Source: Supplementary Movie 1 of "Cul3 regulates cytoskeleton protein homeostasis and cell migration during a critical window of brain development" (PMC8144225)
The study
Cul3 encodes a ubiquitin ligase, which marks proteins for degradation. The authors compare mice carrying one working copy of Cul3 (Cul3+/-) with wild-type littermates, and use neural progenitor cells (NPCs) from embryonic day 13.5 cortex to study cell movement in culture.

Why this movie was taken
It is the wild-type (Cul3+/+) example of a neurosphere assay; a separate movie shows Cul3+/-. About 2,000 NPCs were left overnight to assemble into a sphere, which was embedded in a 3D gel, covered with growth medium and filmed. Bright-field, single panel, no fluorescent marker, no printed clock or scale bar. The movie description says matrigel and 72 h after plating; the methods describe 72 h filming, one image every 10 min with a ×10 objective, for spheres in bovine collagen, so the gel is uncertain. The file has 394 frames, about 65.5 h at 10 min per frame, so the exact timing is also uncertain.

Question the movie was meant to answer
How do a wild-type neurosphere and its cells behave in a 3D gel over time, and how much, if at all, do individual cells move?

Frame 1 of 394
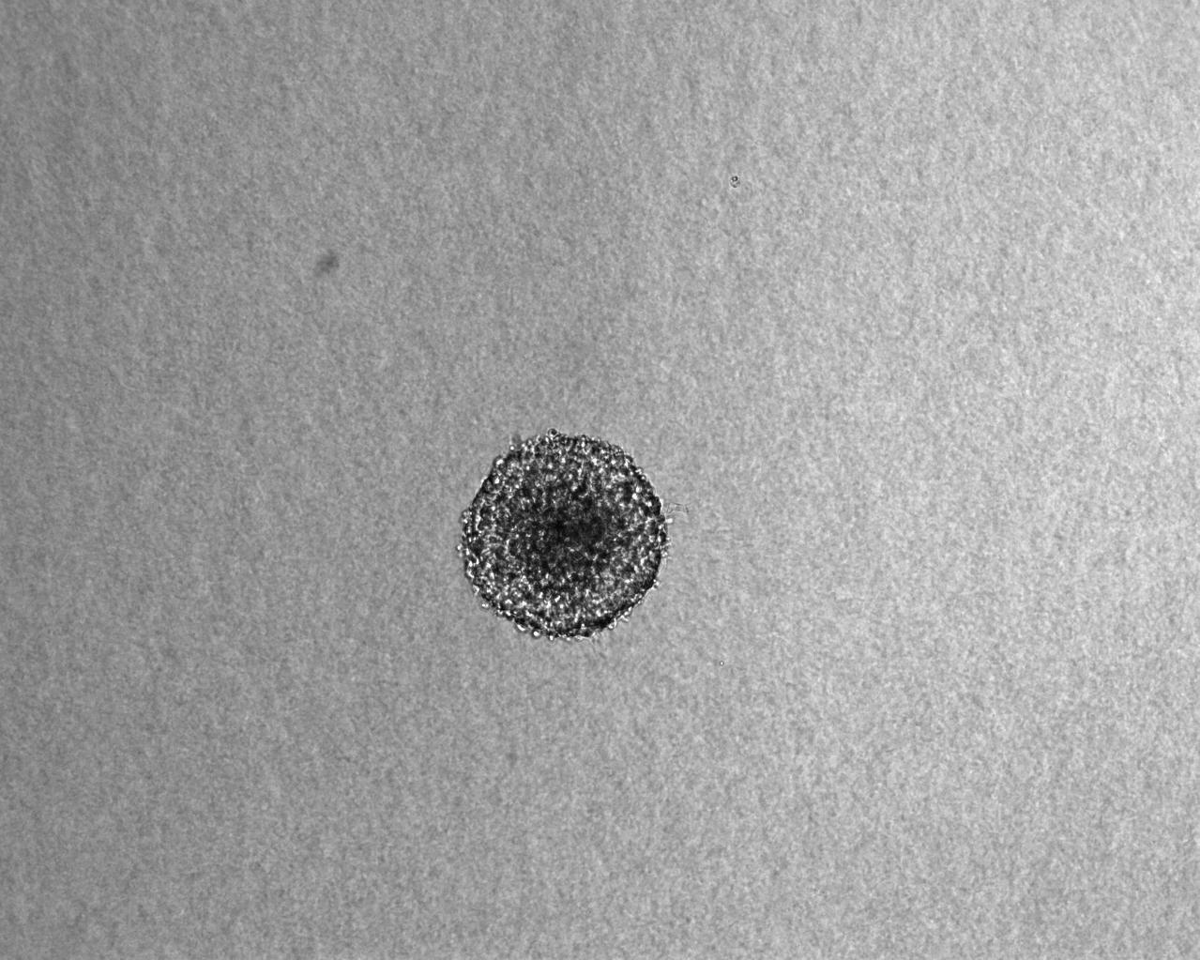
The wild-type neural progenitors have packed overnight into a single compact sphere, and nearly all of them are still held within it. In the embryonic cortex at this age, progenitors divide near the ventricle and their neuronal daughters migrate outward along radial glial fibres. Here that scaffold is replaced by a gel, so to leave, a cell must loosen its cell-cell contacts (N-cadherin is the usual one in neural progenitors), grip the matrix, probably through integrins, and pull itself forward with actin, myosin and microtubules. Cul3 ligase sets the levels of proteins that could affect these steps; this sphere, with both gene copies, gives the baseline for how far and how fast cells escape.

At the start, adhesion dominates: the outline is nearly circular, and rounded cells bulge slightly from the rim without a detached halo of migrants. The darker core is expected where light crosses the most cell layers, so it is not by itself evidence of cell death. The surface cells may already be engaging the gel, because a few hair-fine projections reach out from one flank and the lower edge. These are probably early cell processes, though strained matrix fibres could look similar in bright-field. One frame cannot show movement.

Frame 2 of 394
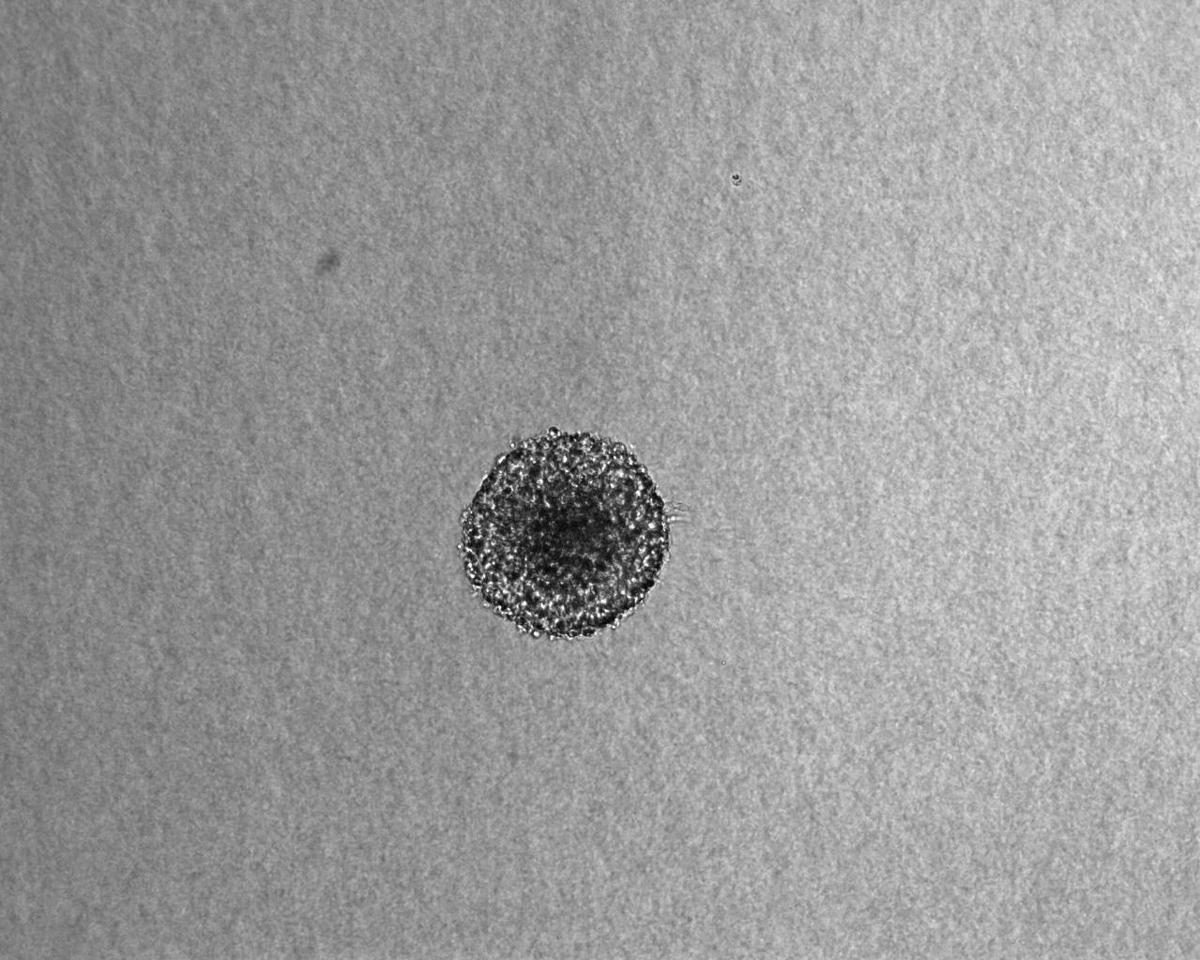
The surface progenitors on one flank may be beginning to probe the gel, while the rest of the sphere stays bound together. Beside a fine filament that was already there and reaches no farther than before, a short bright stub now continues outward as a strand, about as far as the filament does. Growth over a nominal 10 min would suit actin-driven protrusion, which can extend a thin process well before the cell body and nucleus follow. However, brightness and focus change across the whole field between these two frames, and a distant body in the gel sharpens as well, so the strand may partly have come into view rather than grown. Fibres pulled taut by the same cells could also contribute, so these two frames alone do not settle what the strands are.

No cell body has clearly left the sphere. Its outline and diameter are essentially unchanged, and the rounded cells at the rim remain attached, so cell-cell adhesion still holds. The mottled interior looks different, but with the focus shifted this cannot be read as cells rearranging.

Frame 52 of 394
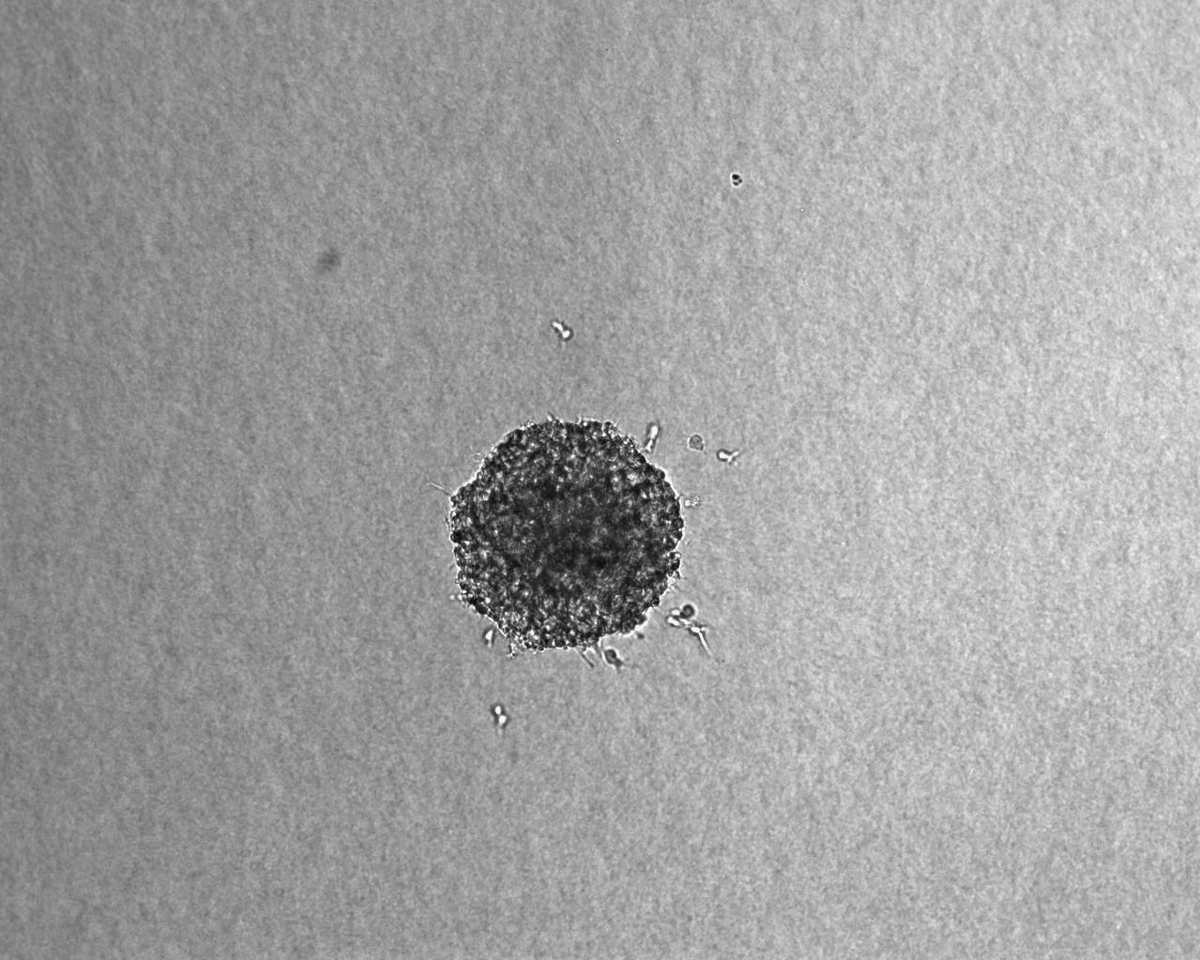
The wild-type progenitors have moved from probing the gel to leaving the sphere one by one, over a nominal 8 h. Processes come first: the flank strands lengthen and then shorten without clearly launching a cell there, which supports dynamic cell processes over passive fibres. Single cells then appear just beyond the lower rim, the first within about 3 h. Most escapes come later, and by now several elongated cells lie free of the sphere in different directions.

Movement is uneven. The cells above and below the sphere probably left from sites where long processes had just formed, covering several cell lengths in about 90 min; both have since nearly stalled. This suits process extension followed by bursts of actomyosin-driven nuclear advance. On the lower flank, one dark cell slid out of the sphere within about half an hour, at about 4 h, and pushed a process farther outward. Its body did not follow: within about 2 h it drew the process back and rounded, and it has moved only about one cell diameter in the 4 h since it left. Others now emerge beside it, so the gel there is passable; it may be paused or dying.

The sphere has widened by roughly 10%, probably through division, loosening or flattening, while most cells remain attached.

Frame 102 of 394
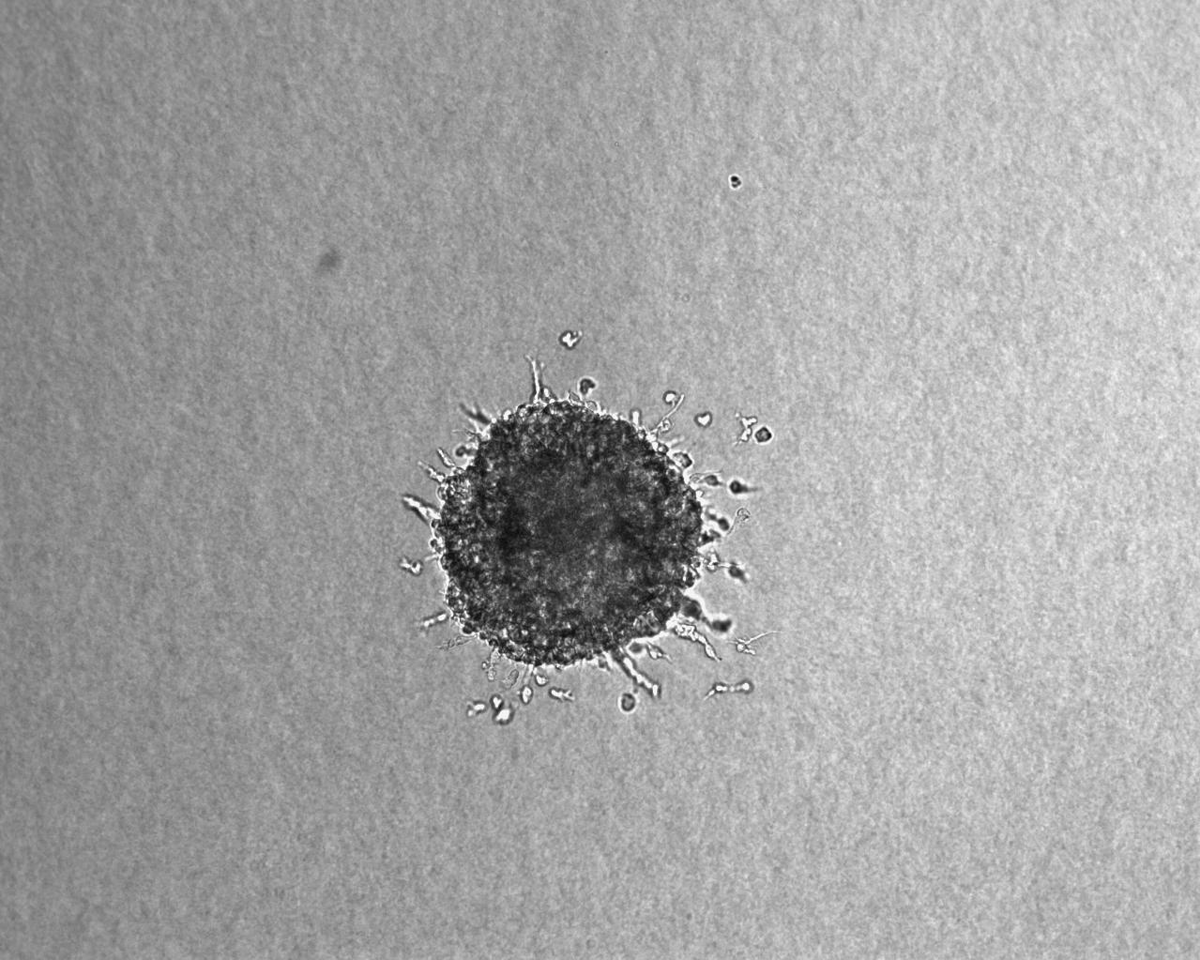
Escape now involves most of the sphere's surface, yet the wild-type cells leave without advancing as a front. Over about 8 h, processes and emerging cells spread around nearly the whole rim, most densely on the flank where many first appeared. Most cells out in the gel still lie within roughly one sphere radius of the rim.

The cells found above and below the sphere have made almost no net progress, although the lower one extended a long process and drew it back. On the busiest flank, a cell led by a long outward process later appears rounded with no visible process. Another detached, paused, then stretched sideways to the sphere. This suits repeated probing with only occasional advance of the cell body, perhaps because no radial glial track guides it. Rounding could also precede division, but no clear division can be followed.

The sphere has widened by about another 14% despite losing cells. Proliferation is plausible, but loosening or flattening could contribute.

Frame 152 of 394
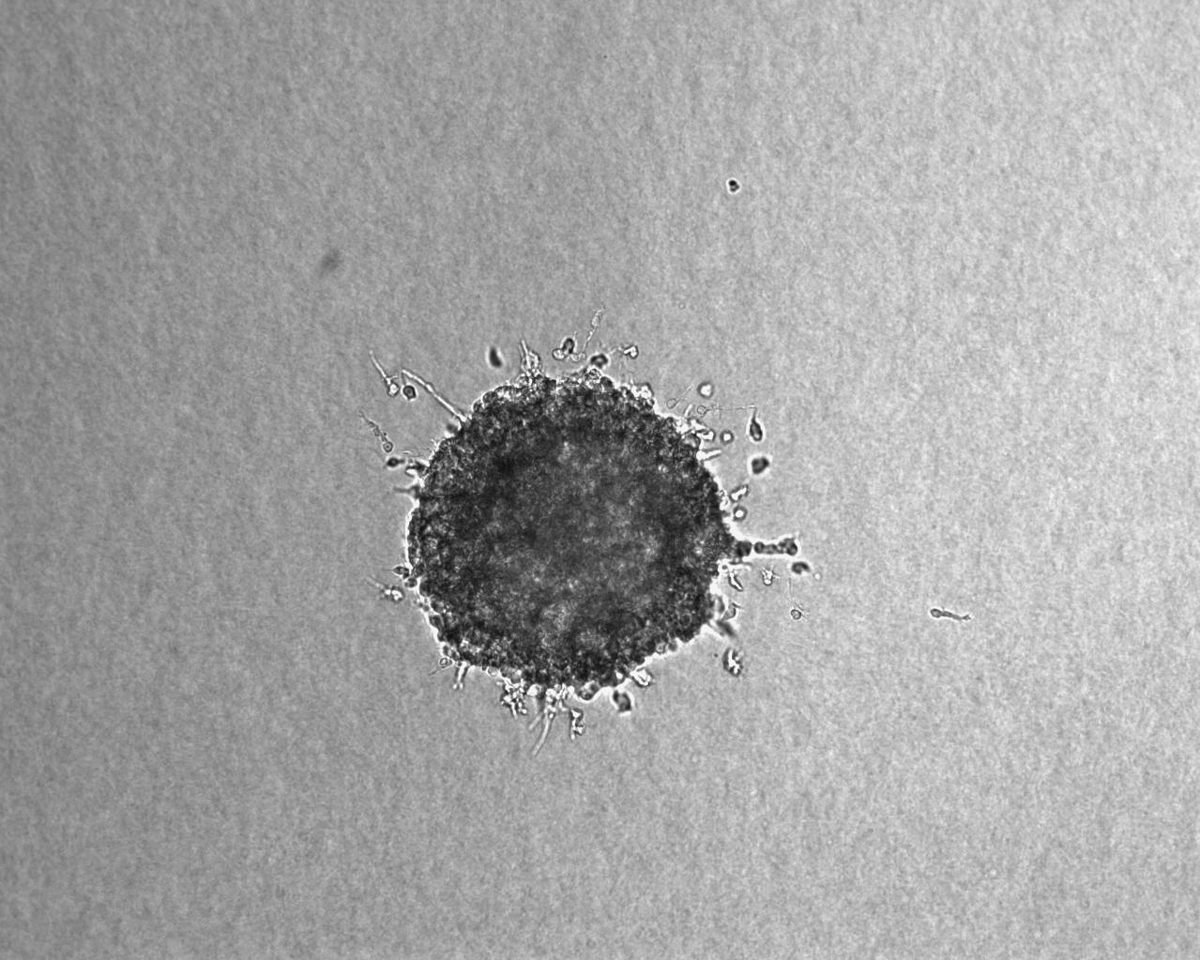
Wild-type progenitors can move persistently once they get going, although most of their neighbours still do not. One cell beyond the busiest flank now lies about 1.4 sphere radii from the rim. Over roughly its last 3 h it crossed about two-thirds of a radius at a nearly constant pace, with a short process pointing outward. Steady polarity and repeated pulling of the nucleus toward that process probably drive it. It shows that the gel itself permits long travel, so the stalling of other cells probably reflects differences in their polarity, adhesion or cell state.

On the same flank, a pointed outgrowth has lengthened into a stalk lined with several cell bodies. This refines the earlier picture of one-by-one escape: some cells seem to follow a shared path, resembling the chains of migrating neuroblasts known elsewhere.

The sphere has widened by about another 20%. Below it, the rim has nearly caught up with a stationary cell, so fewer clear gaps there need not mean cells returned.

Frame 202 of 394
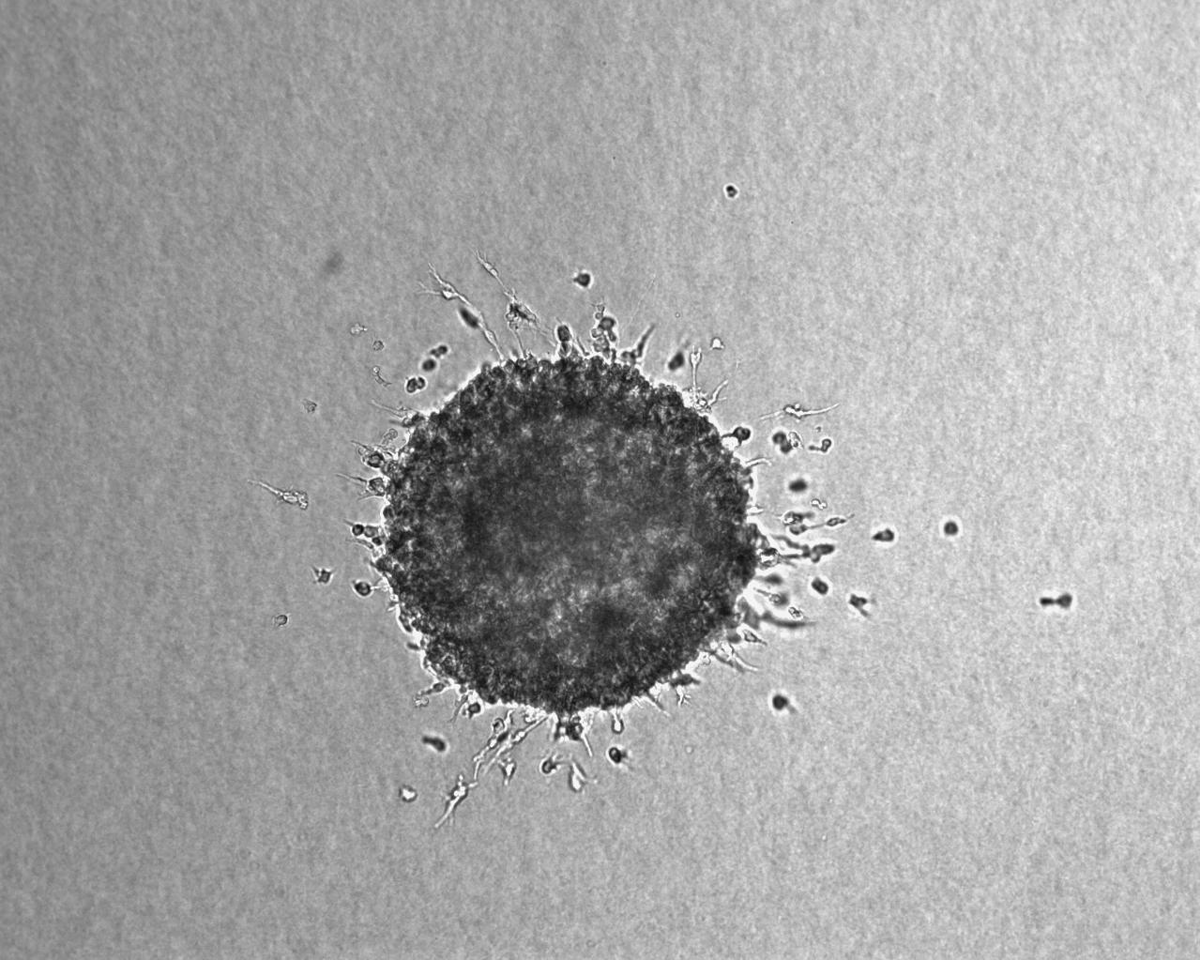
Wild-type progenitors now seem to move in bouts, because even the persistent leader stops. It kept going for about 3 h, then rounded up and made no further progress for over 5 h, and is now two-lobed. Rounding followed by that shape could be division, but a short process or a second cell would look similar.

Two cells from the busiest flank, probably off the stalk's tip, travelled nearly half a sphere radius in about 3 h, then also rounded and stalled. Since they stop at different distances, a cell-intrinsic loss of polarity or grip seems likelier than a barrier in the gel. The stalk itself has dispersed, so the chain I suggested was at most transient, although short files now lie above and below the sphere. On the opposite flank, a newly freed cell advances behind an outward process.

The sphere has widened by about another 17% while shedding more cells, which suits continued proliferation, with loosening or flattening still possible.

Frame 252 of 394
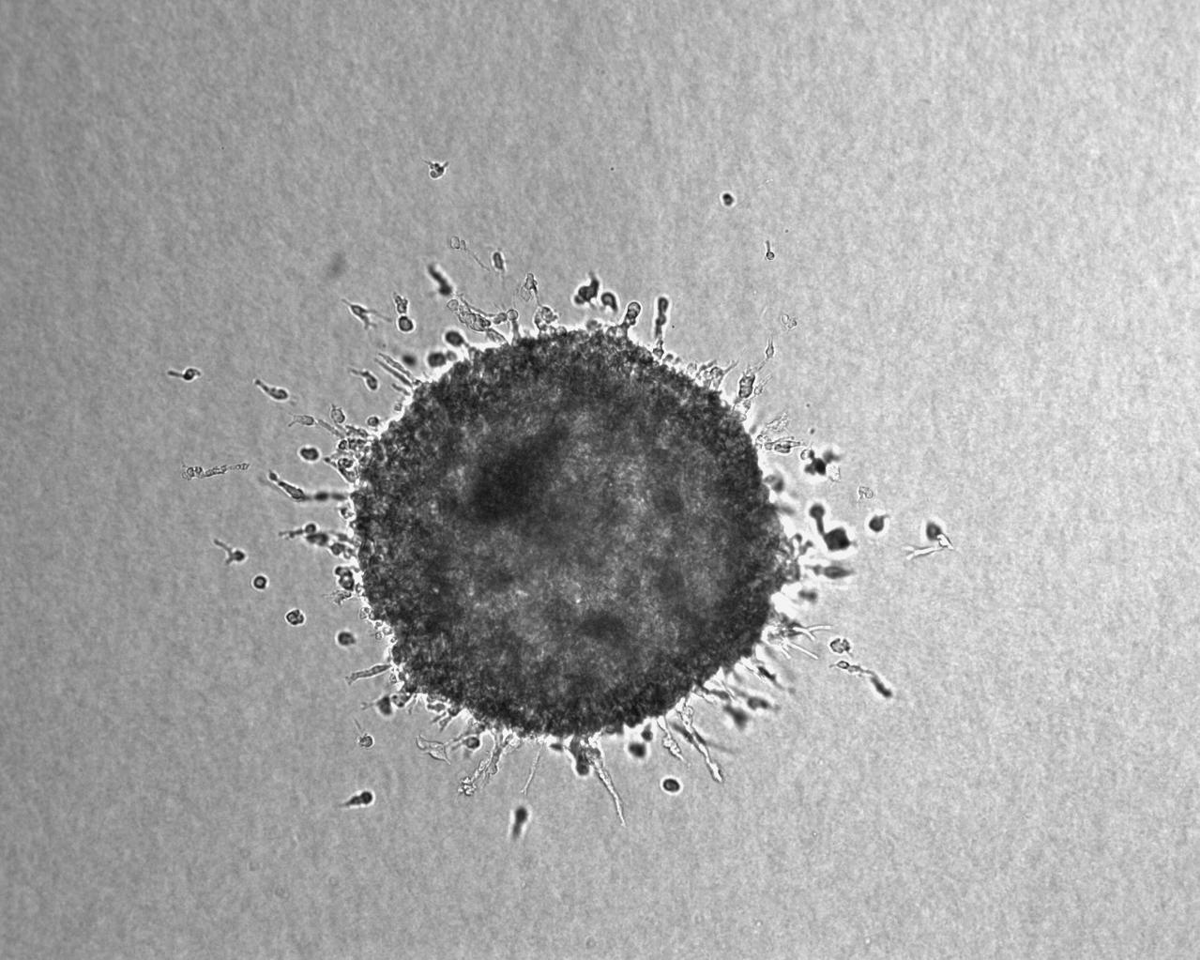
Wild-type progenitors can restart and even reverse, so stopping is not a final arrest. The far leader, rounded and two-lobed before, elongated again within about 80 min and crept back toward the sphere, retracing roughly three-fifths of a sphere radius over a nominal 8 h, about a third of its outward speed. It now lies beside a rounded cell that moved only about a tenth of a radius, so drift of the gel cannot explain the return. No sister cell is seen parting from it, making the earlier shape less likely to have been a division. It probably repolarised its actin and microtubules, perhaps drawn by cues from other cells or simply turning at random.

On the opposite flank, the newly freed cell advanced by about three-fifths of a radius in roughly 4 h, grew two leading processes, and then resolved into two bodies. One kept facing outward while the other rounded briefly beside its trailing thread. They could be daughters of a division or two cells that had travelled together. The pair then drew together into a beaded file and shifted slightly back toward the sphere. That formerly quiet flank now releases many cells.

The sphere widened by another 14%. A persistent dark patch formed inside it, possibly denser packing or dying cells, which bright-field cannot separate.

